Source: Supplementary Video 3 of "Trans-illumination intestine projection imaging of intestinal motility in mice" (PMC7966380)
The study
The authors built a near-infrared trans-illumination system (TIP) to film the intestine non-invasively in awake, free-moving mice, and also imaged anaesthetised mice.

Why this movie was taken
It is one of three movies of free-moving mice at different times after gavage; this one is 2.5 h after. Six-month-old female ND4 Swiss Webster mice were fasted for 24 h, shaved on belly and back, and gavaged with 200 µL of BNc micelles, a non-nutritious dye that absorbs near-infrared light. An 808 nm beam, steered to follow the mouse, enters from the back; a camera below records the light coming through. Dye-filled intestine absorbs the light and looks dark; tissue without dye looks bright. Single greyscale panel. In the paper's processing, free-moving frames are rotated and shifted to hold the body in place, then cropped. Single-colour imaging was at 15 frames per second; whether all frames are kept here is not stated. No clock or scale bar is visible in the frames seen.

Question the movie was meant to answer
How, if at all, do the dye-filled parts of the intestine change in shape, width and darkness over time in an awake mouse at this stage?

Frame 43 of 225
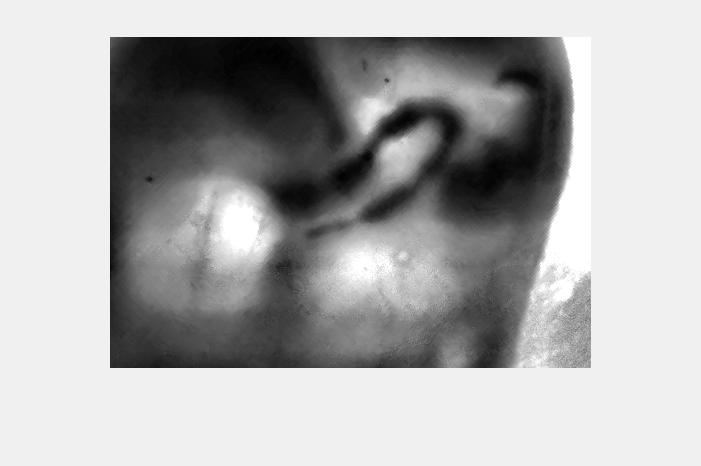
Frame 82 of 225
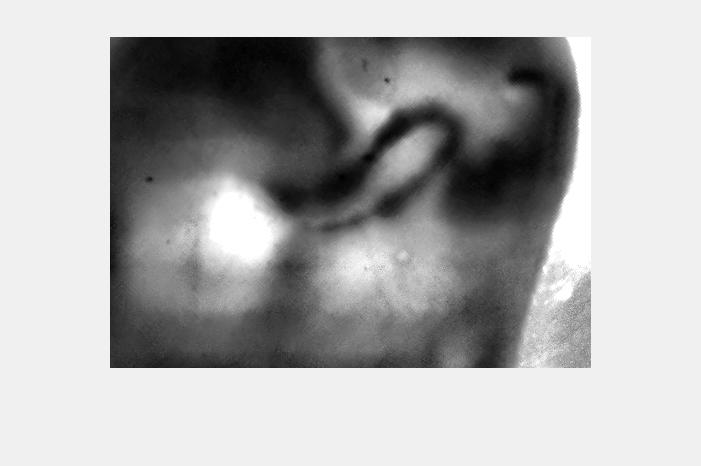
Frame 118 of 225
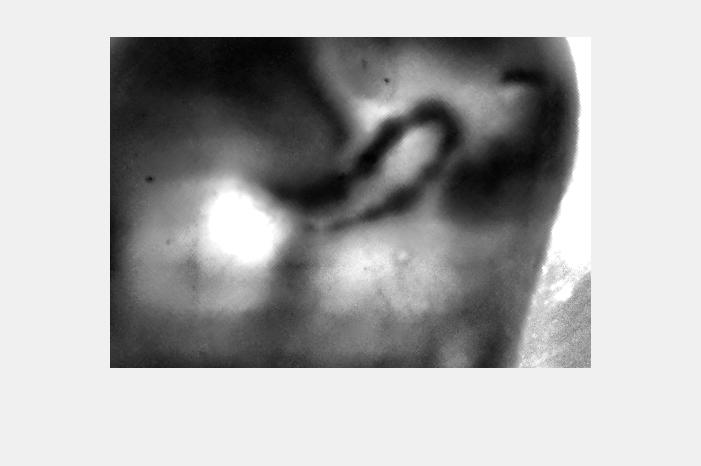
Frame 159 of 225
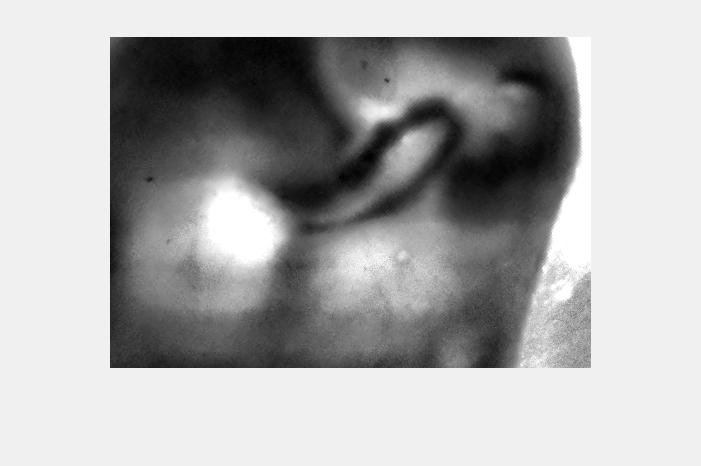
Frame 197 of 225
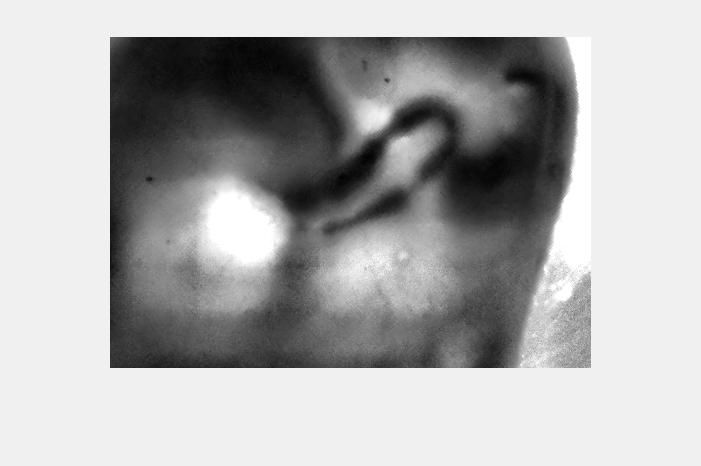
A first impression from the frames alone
Alternation is lopsided in time, hinting at a hidden direction inside apparently stationary mixing. Frames show, as measured in the earlier summary: after one neck releases, the next one toward the bend opens about 9 frames later, but the return takes about 14 frames. Pure mixing between equal neighbours would split the cycle about evenly. Inference: a travelling slow wave may be superimposed on the standing pattern, which could give weak net transport toward the thin end even though no bolus is seen to travel. Uneven neck sites or sway could also bias the timing, and one stretch of the thin limb did not show the bias.

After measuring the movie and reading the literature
Gut-mixing necks jump onward faster than back
In one awake mouse the gut pinches that knead its contents do not swap places evenly: 65 of 69 pinches were followed sooner by one farther along the gut than by one farther back, which fits a steady wave running under the kneading, as the source paper already proposes.

What would settle the biology is missing: no electrical recording, no known oral end, and no dye tracking over minutes. The uneven timing also fails the shuffle test in the paper's other movies. The claims below therefore concern one loop in one mouse.

The dye-filled loop kneads: necks open and close in alternate places, so dark beads split and merge. The first reader saw that the alternation is uneven, and it is. The next neck toward the bend follows about 9.2 frames later, the next one back about 13.5. For 65 of 69 necks with both neighbours the return is slower, in all four regions; four necks and one thin-limb block go the other way. Shifting sites independently in time matches the bias in 2 of 200 shuffles. A wider pairing window hid the bias by taking second neighbours, and the narrower window was chosen afterwards.

It is not sway: it survives without registration and with breathing averaged out, and a standing synthetic with the measured sway shows none. Fixed uneven sites fit poorly, because the sites creep 8-14 px per cycle toward the thin end. Drift alone would change distances, not times (inference).

A travelling wave fits. The component toward the thin end keeps a period near 21 frames in 10 of 10 segments, while the backward one is slower, 23-28 frames. Adding two such waves gives a bias of 4.4-4.5 frames with the wavelength from the neck lattice, but only 2.2 with the wavelength from filtering; 5.1 was observed. Total power is not one-sided. So the wave is likely, not proven.

Elsewhere, 39 of 42 paired events in the 70-minute movie and 29 of 31 in the anaesthetised right limb are uneven in one sense, but 44 and 35 of 200 shuffles do as well. The left anaesthetised limb is unclear. The 21-minute movie shows one-way bands, as peristalsis should.

The cause is inferred. The paper explains segmentation by pacemaker slow waves meeting a much slower propagating wave, and a review gives a two-rhythm account. Its Fig. 2b and Supplementary Fig. 7 plot this experiment as a checkerboard; Fig. 4 and Supplementary Fig. 13 show longer maps. None measures the uneven delay.

Net transport is not shown. Segment darkness is nearly flat, and in the anaesthetised mouse's lattice the sites creep against the quick direction. What is left as new is a measured delay and site creep in one awake mouse, and two closer papers could not be opened.

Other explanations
1) Sway, breathing or registration: 0.02. Unchanged without registration or breathing; standing synthetics with sway show none.
2) Neighbouring sites with arbitrary fixed phase offsets, no wave: about 0.1. 2 of 200 shuffles match in this movie; it cannot be excluded in movies 2 and 4 (22-44 and 21-35 of 200).
3) Uneven but stationary neck sites: 0.03. Sites creep 8-14 px per cycle.
4) A standing pattern that merely drifts: 0.03. Drift makes step lengths unequal but leaves times equal (inference).
5) Backward component as a lower sideband of pacemaker entrainment (PMC7494877): about 0.2 as its source; compatible with a travelling wave.
6) Neural rather than ICC control (reviewed in PMC3989585): not separable here.

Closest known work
Nearest paper opened: PMC7966380 (source): same experiment, plots the checkerboard and proposes a propagating pacemaker wave; it does not measure uneven delay or site creep. Left as new: only those numbers, in one mouse. PMC3989585 (opened): segmentation from phase-amplitude coupling of the slow wave with a lower ICC-DMP rhythm, contractions 'propagating over a few mm'; no such timing in awake mice. PMC7494877 (keyword passages): propagating contractions with a lower sideband at frequency steps; says segmentation may be different. PMC7817771 (keyword passages): ex vivo mouse intestine, 36.7 cpm contractions that can change to segmentation. PMC4740389 (keyword look): only its reference list was returned. Not openable: PMC4885742 (Huizinga 2014) and PMC4572367 (Huizinga 2015, 'critical importance of propagation velocity'); both may already contain the tilted lattice.

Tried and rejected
Wide-window pairing mixed second neighbours and hid or reversed the bias; I chose the narrower window after seeing the lattice, so it was not preset; autocorrelation gave the same steps in most regions. A 30-32-frame spectral peak on the thin limb looked like a frequency step, but the filtered onward component stays near 21 frames. Total directional power does not pick a direction (1.02). The dye-shift test over 225 frames was uninformative. Repetition by shuffle test failed in movies 2 and 4, so the earlier claim that the bias recurs was narrowed. Two 2014-2015 papers could not be opened.

